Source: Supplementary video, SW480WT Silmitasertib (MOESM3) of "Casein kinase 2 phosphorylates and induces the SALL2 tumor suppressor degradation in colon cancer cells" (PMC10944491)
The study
The authors ask whether and how CK2 acts on SALL2, and how human cancer cells with or without SALL2 respond to Silmitasertib (CX-4945), a drug that inhibits CK2.

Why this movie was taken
It is one of four matching conditions: SALL2 wild-type or SALL2 knockout SW480 cells, each given DMSO (vehicle) or Silmitasertib. Here wild-type SW480 colorectal cancer cells are in 25 µM Silmitasertib with 30 nM Sytox Green. Grey is the transmitted-light image; green is Sytox Green, used to mark dead cells. Single panel, IncuCyte S3, 20× objective, one image per hour for 24 h; clock at lower right. Scale bar 200 µm; field 0.88 × 0.65 mm.

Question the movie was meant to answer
How do the appearance and survival of wild-type SW480 cells change, if at all, during 24 h in the drug, and when?

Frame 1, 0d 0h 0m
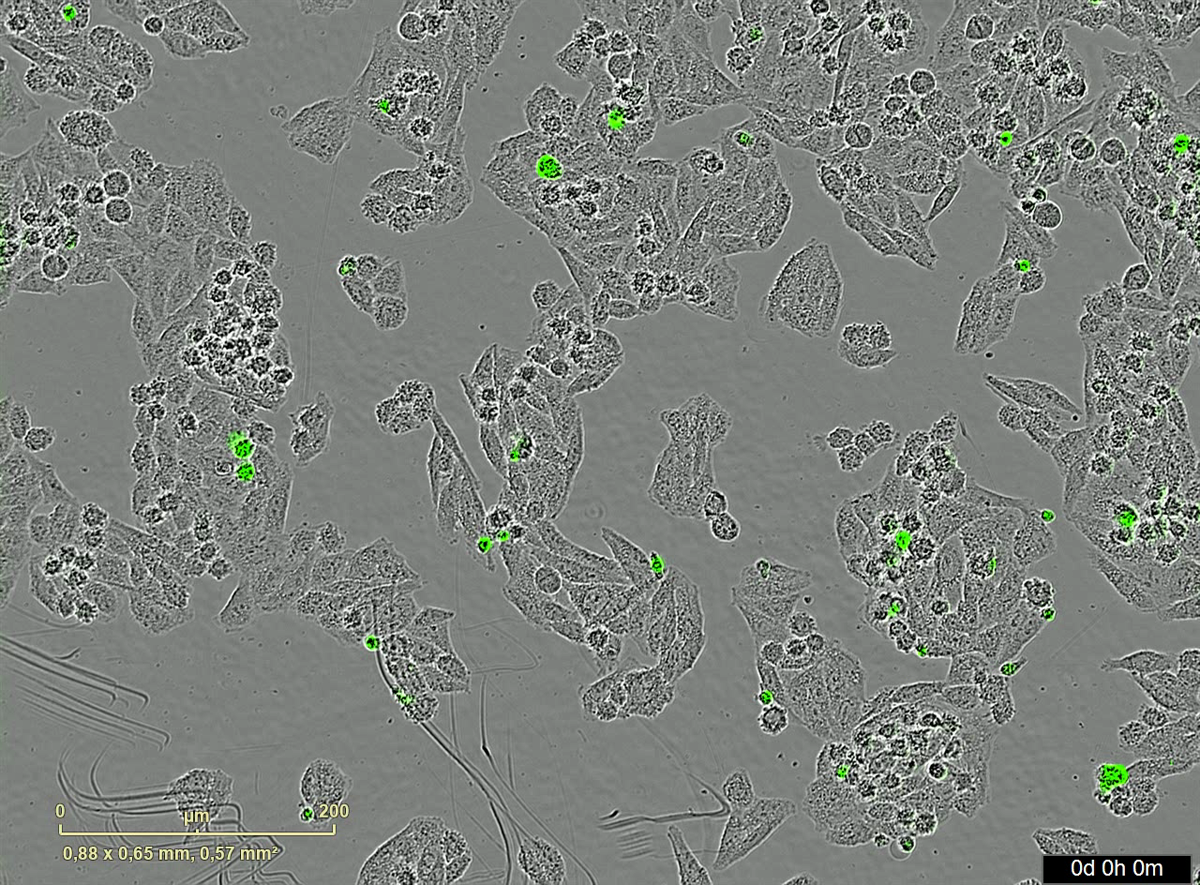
The cells here are SW480, an epithelial line from a human colorectal carcinoma, growing as attached islands in which neighbours hold each other along shared borders. CK2 is a constitutively active serine/threonine kinase, and in many tumour cells it supports survival and proliferation. Silmitasertib occupies its ATP site. SALL2, still present in these wild-type cells, is a transcription factor that has been linked to growth arrest and apoptosis in other work, so the comparison with knockout cells asks whether it shapes the response to losing CK2 activity. Sytox Green cannot cross an intact plasma membrane; it lights up on nucleic acids once the membrane fails, so it reports late death, not its onset or route.

At time zero the population looks largely healthy. Most cells are flat, well spread and dye-negative, with granular cytoplasm and clear borders, and the islands leave open substrate to grow into. Many rounded cells sit on or beside the islands. SW480 normally includes loosely attached round cells; some smooth ones are probably in mitosis, and a touching pair at one island's edge may be recent daughters. A few dozen scattered cells or fragments already take up Sytox, most likely background death that precedes any drug effect. That is the baseline for later loss of viability.

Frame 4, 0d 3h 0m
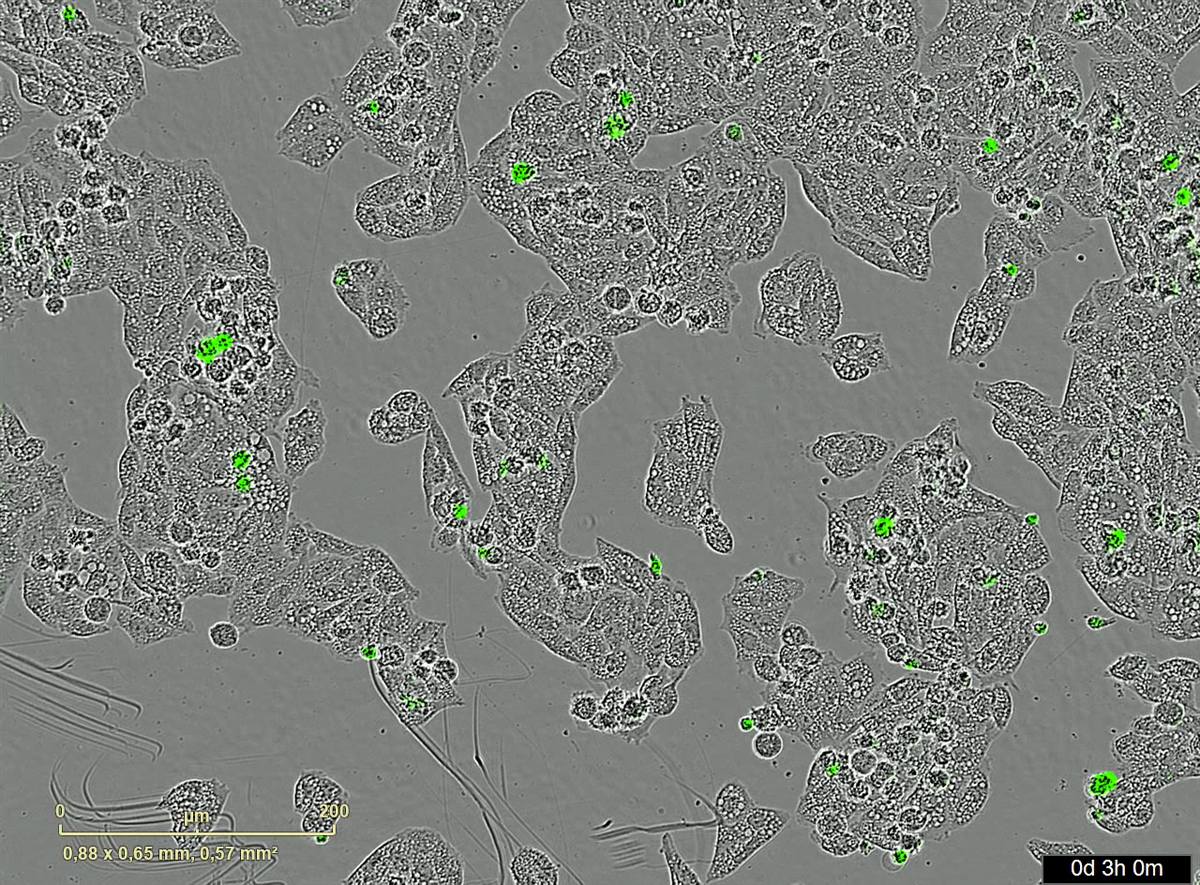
The attached cells are filling with vacuoles while keeping their plasma membranes intact. At 1 h the cytoplasm is only slightly coarser in most cells, although at least one cell already holds small clear vacuoles. By 2 h, clear round compartments are recognisable in many cells, and by 3 h they are larger and present in almost every island. Such a fast, near-synchronous change suggests disturbed membrane traffic rather than a slow transcriptional programme. In other work on colorectal cancer lines, including SW480, the same dose causes massive vacuolation within 6 h; in one of them (DLD-1) the vacuoles were acidic and carried late endosomal markers, and the death was called methuosis-like (PMC6347595). That is probably happening here, but transmitted light cannot identify the compartment. Whether it reports CK2 loss is disputed: CK2α knockdown alone produced vacuoles in that colorectal work, but did not in cholangiocarcinoma cells (PMC6162756).

Survival has barely changed. A bright Sytox-positive pair appears by 2 h among rounded cells on one island, but vacuolated cells stay largely dye-negative, spread and attached. Many rounded cells at island surfaces appear to flatten into the sheet, so much of the initial rounding was reversible.

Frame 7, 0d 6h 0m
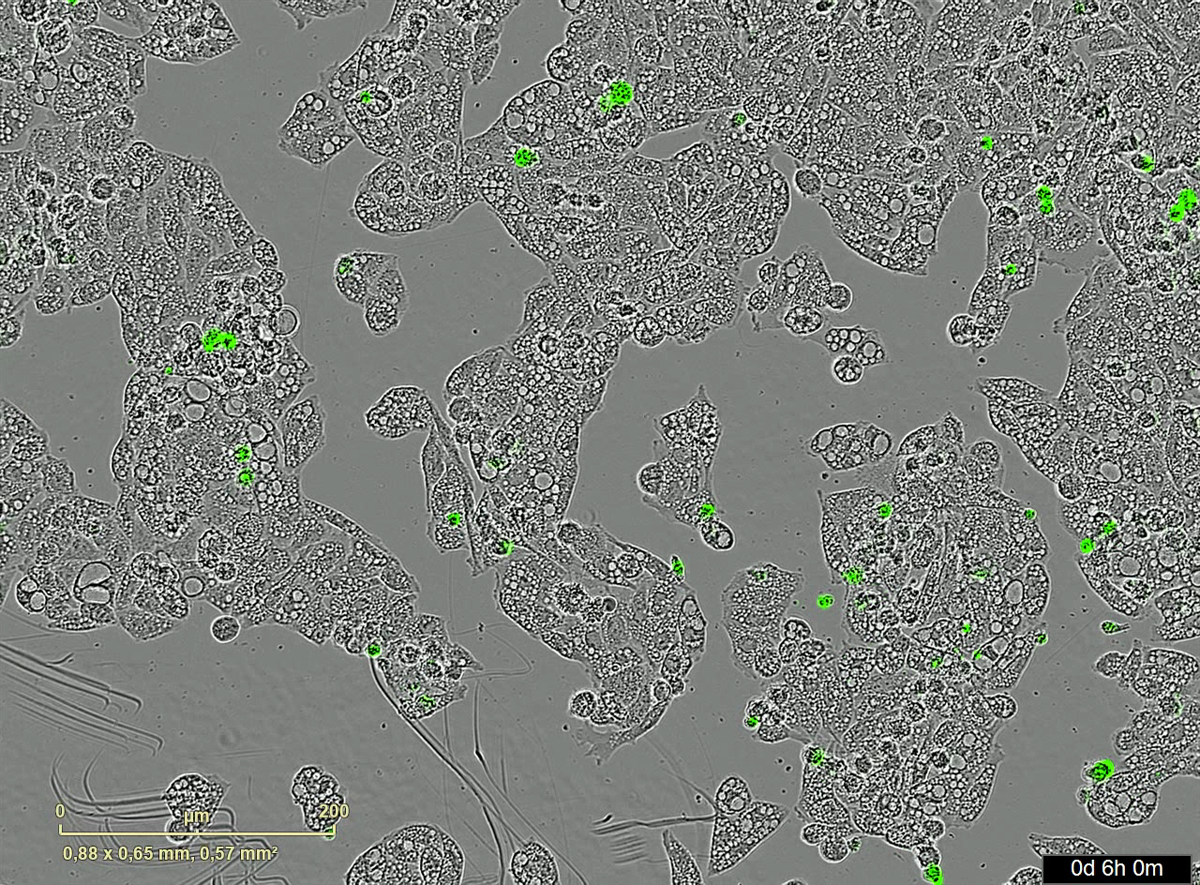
The vacuoles are now enlarging and probably merging, while most cells keep their plasma membranes sealed. Fine, foamy compartments at 3 h give way by 5-6 h to fewer, larger ones in many cells. The largest are over 20 µm wide and crowd the cytoplasm. Homotypic fusion plus continued fluid entry, with too little membrane recycled or tubulated away, would explain this coarsening. It fits the methuosis-like reading, but osmotic swelling of late endosomes or lysosomes would look similar.

Some vacuolated cells still appear able to divide. In several small islands, vacuolated edge cells round up between 4 and 6 h and stay dye-negative. One that is a smooth sphere at 4-5 h is replaced by two smaller bodies at 6 h, so at least part of this rounding is probably mitosis. Loss of adhesion remains possible for the others. Large islands remain cohesive.

Death lags far behind: only a few new Sytox-positive cells appear, mostly rounded ones, and the total stays close to baseline. At 6 h, even heavy vacuolation is compatible with an intact membrane.

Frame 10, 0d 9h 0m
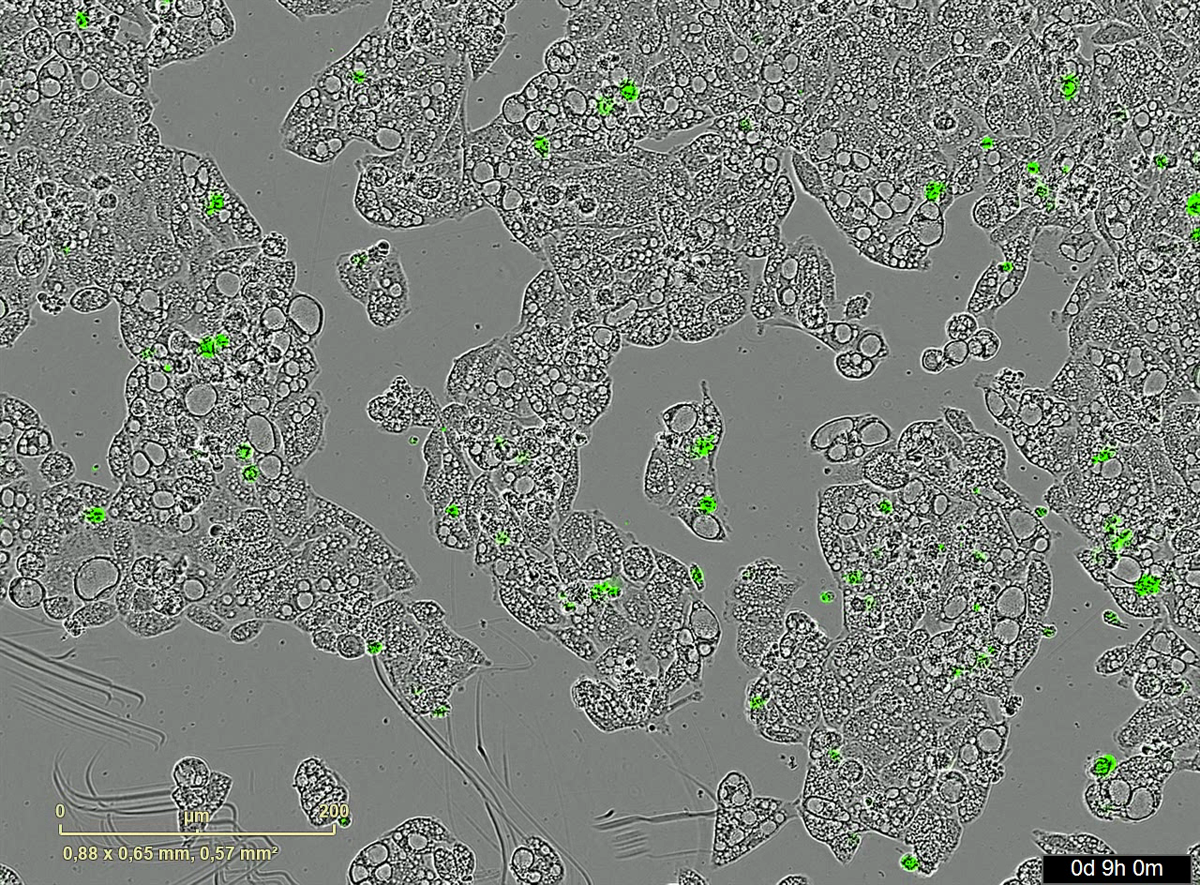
Vacuole fusion and swelling now dominate many cells, and the first losses of viability are appearing among them. In one small isolated island, many modest vacuoles become a few large ones that press against each other and the cell edge. Elsewhere the largest exceed 30 µm. Fewer but larger compartments support fusion, although fluid entry must probably add to it. Other cells stay finely foamy, so the response is uneven.

Rounding is often temporary. The two bodies left by the cell that rounded earlier spread again by 7-8 h as separate vacuolated cells, which supports division. At the tip of one strand, a second rounded body appears by 7 h, and by 9 h four smooth, dye-negative bodies form a loose chain below the strand; division of one or more cells would explain the extra bodies, with weak adhesion afterwards. Contraction of another kind also begins: one small group of cells, still spread at 8 h, is shrunken and lobed by 9 h without dye. Apoptotic-type blebbing could cause this. The main sheets hold.

New Sytox signals appear a few at a time, now often within vacuolated islands, though some may mark loose cells on top. Most cells remain sealed, so death is still sporadic.

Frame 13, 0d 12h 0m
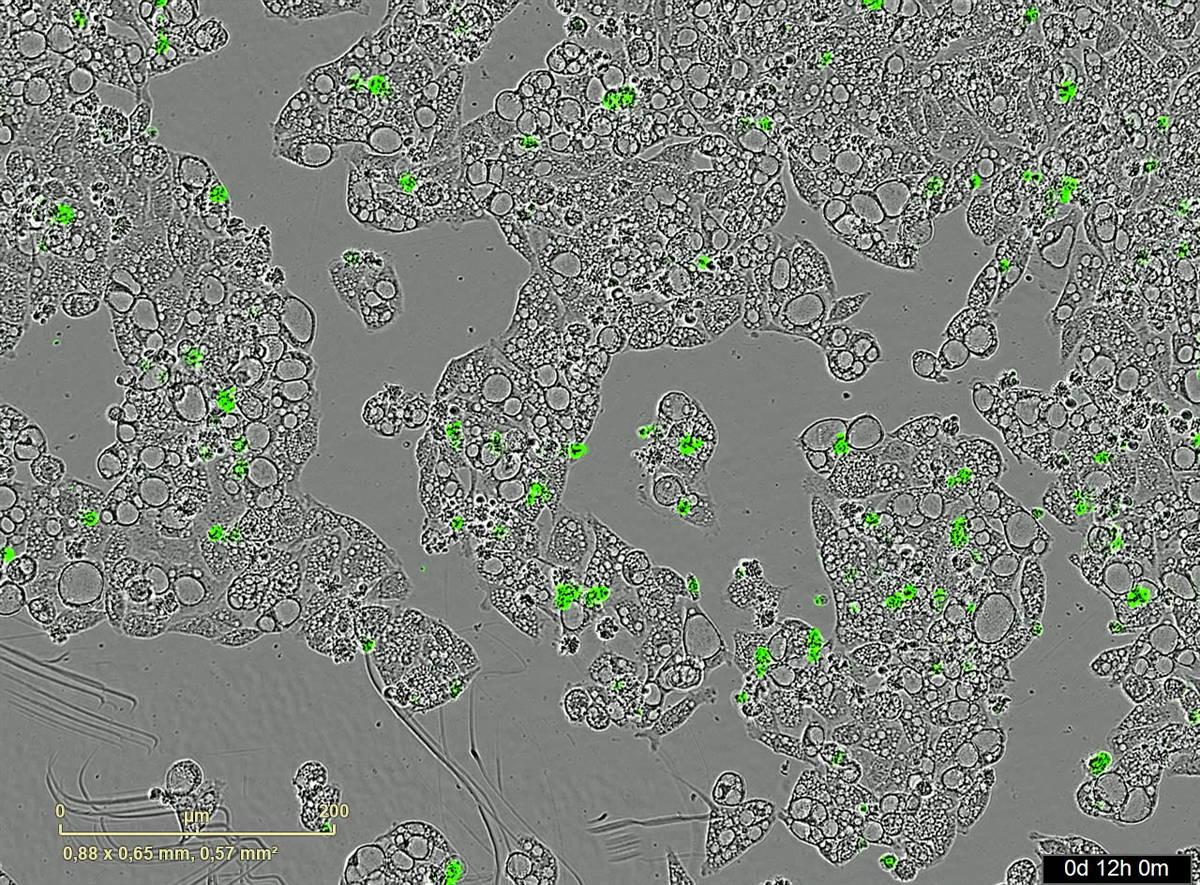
Death is now gaining on vacuolation, though most cells still exclude Sytox; the stained area is nearly twice that at 9 h. Many cells in the right-hand island that were finely foamy at 9 h now hold large vacuoles, so the slower cells are following the same coarsening course. New Sytox signals appear across several islands, many among attached, vacuolated cells. At one island tip, dye is faint at 11 h and bright at 12 h between two huge vacuoles whose outlines persist. If it marks that cell's nucleus, the plasma membrane failed without the vacuoles collapsing.

Other cells change shape first. In the small central island, the dye-negative left side contracts into a lobed cluster by 10 h, and a Sytox-positive body appears beside it only at 12 h. Similar dark, knobbly bodies at other islands remain largely unstained. This order suggests apoptotic-type blebbing with later membrane failure, alongside death with swollen vacuoles. Both routes are guesses: in other colorectal lines the drug causes PARP-1 cleavage, yet a pan-caspase inhibitor does not restore viability (PMC6347595).

Adhesion fails in one place and recovers in another. The lower middle island opens a gap holding knobbly bodies, and two rounded, foamy cells bulge from its edge but stay attached. The loose chain at the strand tip rejoins its strand by 10-11 h, and its cells now hold giant vacuoles.

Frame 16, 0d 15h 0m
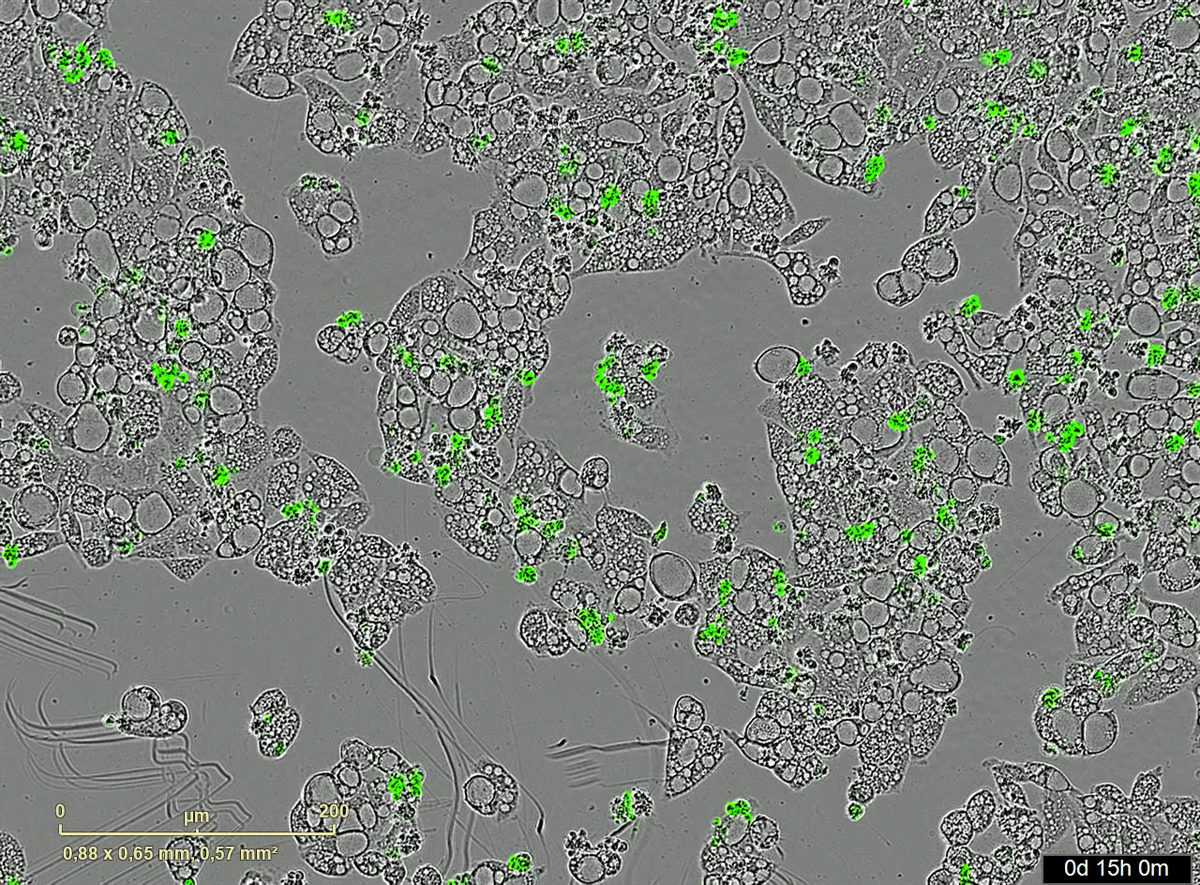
Membrane failure is spreading through the islands, but most vacuolated cells still exclude Sytox. A cell at one end of the upper right island becomes positive by 14 h, as does one in a small rounded cluster left of centre. At the lower end of the lower middle island new strong signals appear by 13 h, while an older positive pair above them loses about half its signal by 14 h, perhaps as DNA degrades or disperses. Dye present now may therefore understate cumulative death.

The central island shows vacuole loss best. Its upper cell still has a large, clear vacuole at 12 h; by 13 h that outline is gone and the cell is contracting, with stained material beside it rather than clearly inside it. The lower cell's vacuole becomes granular at 13 h and is gone by 14 h, leaving a thin remnant. The weak dye there seems to belong to a body that was already stained next to this cell hours before, so the vacuole was lost without clear new dye entry. Rupture, drainage or contraction could each empty it. At the right-hand island tip, in contrast, both giant vacuoles persist beside stained material until 14 h, and one still remains at 15 h, although that dye may mark a neighbouring cell. Elsewhere, swelling and rounding continue without dye.

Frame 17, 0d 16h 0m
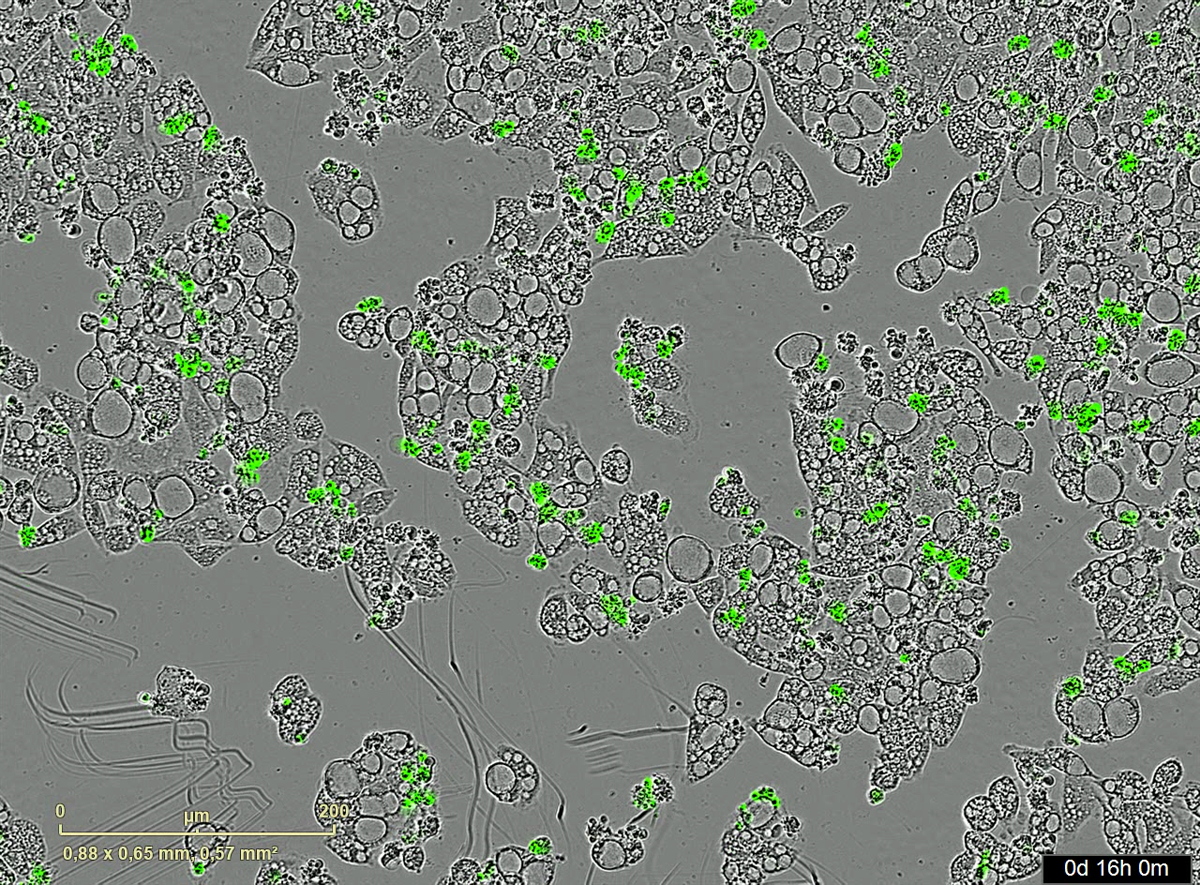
Contraction is now outpacing membrane failure at several island edges. At the upper end of the right-hand island, a finely foamy, spread cell and several neighbours shrink within an hour into dark, knobbly, mostly dye-negative bodies. They expose thin residual material that may be retraction fibres or a flattened remnant. Detachment with strong cortical contraction, probably apoptotic-type blebbing, would fit this speed.

At lower left, an isolated cluster that held large, clear vacuoles at 15 h is a compact granular mass at 16 h, without Sytox except in a small body beside it that was already faintly stained. Its vacuoles were therefore lost before detectable dye entry, the same order as in the lower cell of the central island. Loss of ion gradients after plasma membrane failure is then an unlikely cause. Rapid drainage, fragmentation or contraction-driven rupture is possible, but hourly images miss the step.

A few more Sytox signals appear in the islands, including the upper left one. Many other cells keep giant vacuoles and exclude dye, so Sytox probably undercounts cells already committed to dying.

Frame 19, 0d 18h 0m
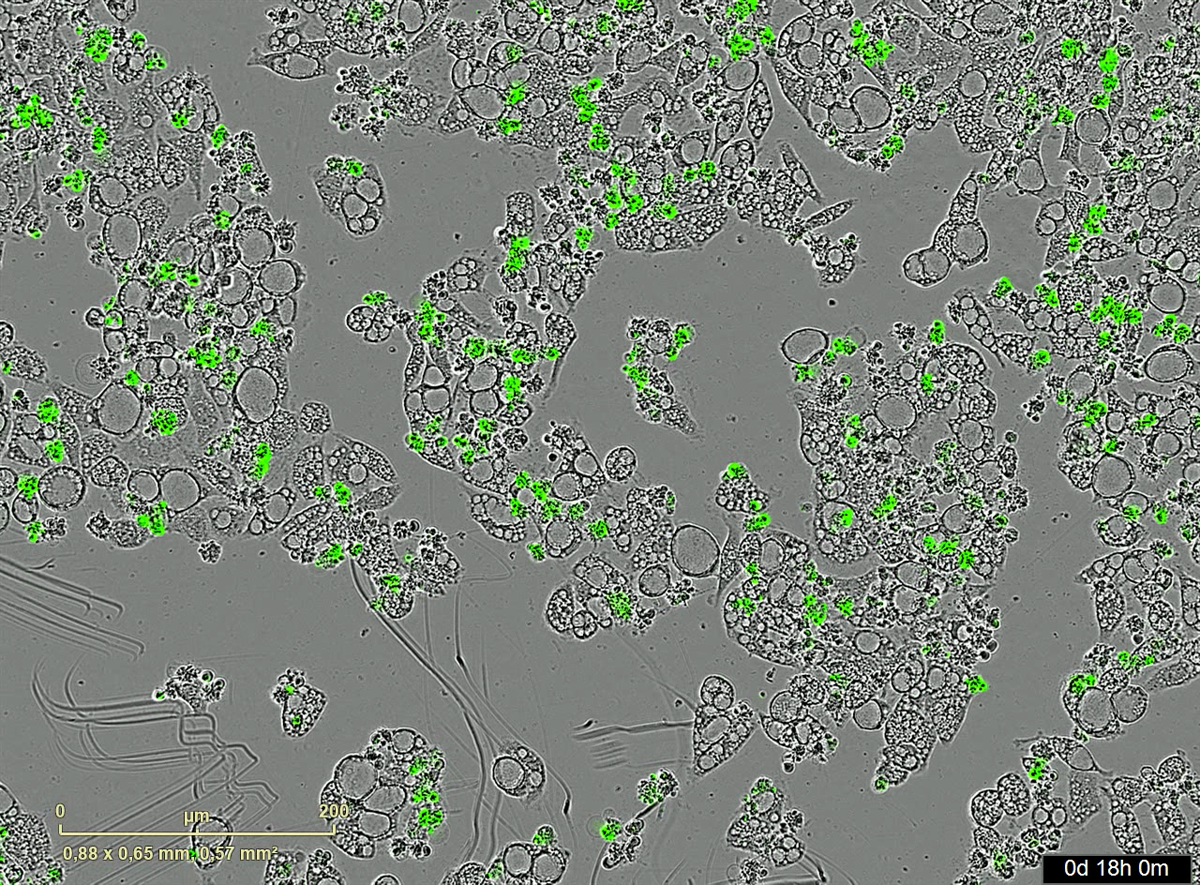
Cell loss is now breaking the islands apart, as contraction and membrane failure spread. In the island left of the central remnant, foamy upper cells pull in by 17 h, and by 18 h they form separate clumps with new Sytox signal beside them. A giant vacuole at its top keeps a clear outline at 17 h and is lost by 18 h, leaving a flatter, distorted area. Each contracting cell probably removes adhesion from its neighbours, so the bridges fail together.

The small dark, knobbly cluster above the lower middle island is mostly unstained at 16 h but has bright signals at both ends by 18 h. This supports contraction first and membrane failure later, as in apoptosis followed by secondary necrosis. The granular mass at lower left breaks into rounded bodies and one of its knobs takes up dye by 18 h, two hours after it compacted, while the rest still excludes it. The delay therefore varies even within one cluster.

In the small isolated island at upper left, the large vacuoles persist and the cells around them stay dye-negative. Sytox there is confined to small shrunken bodies at its upper edge, one of which brightens by 18 h. Swelling alone does not set the time of death.

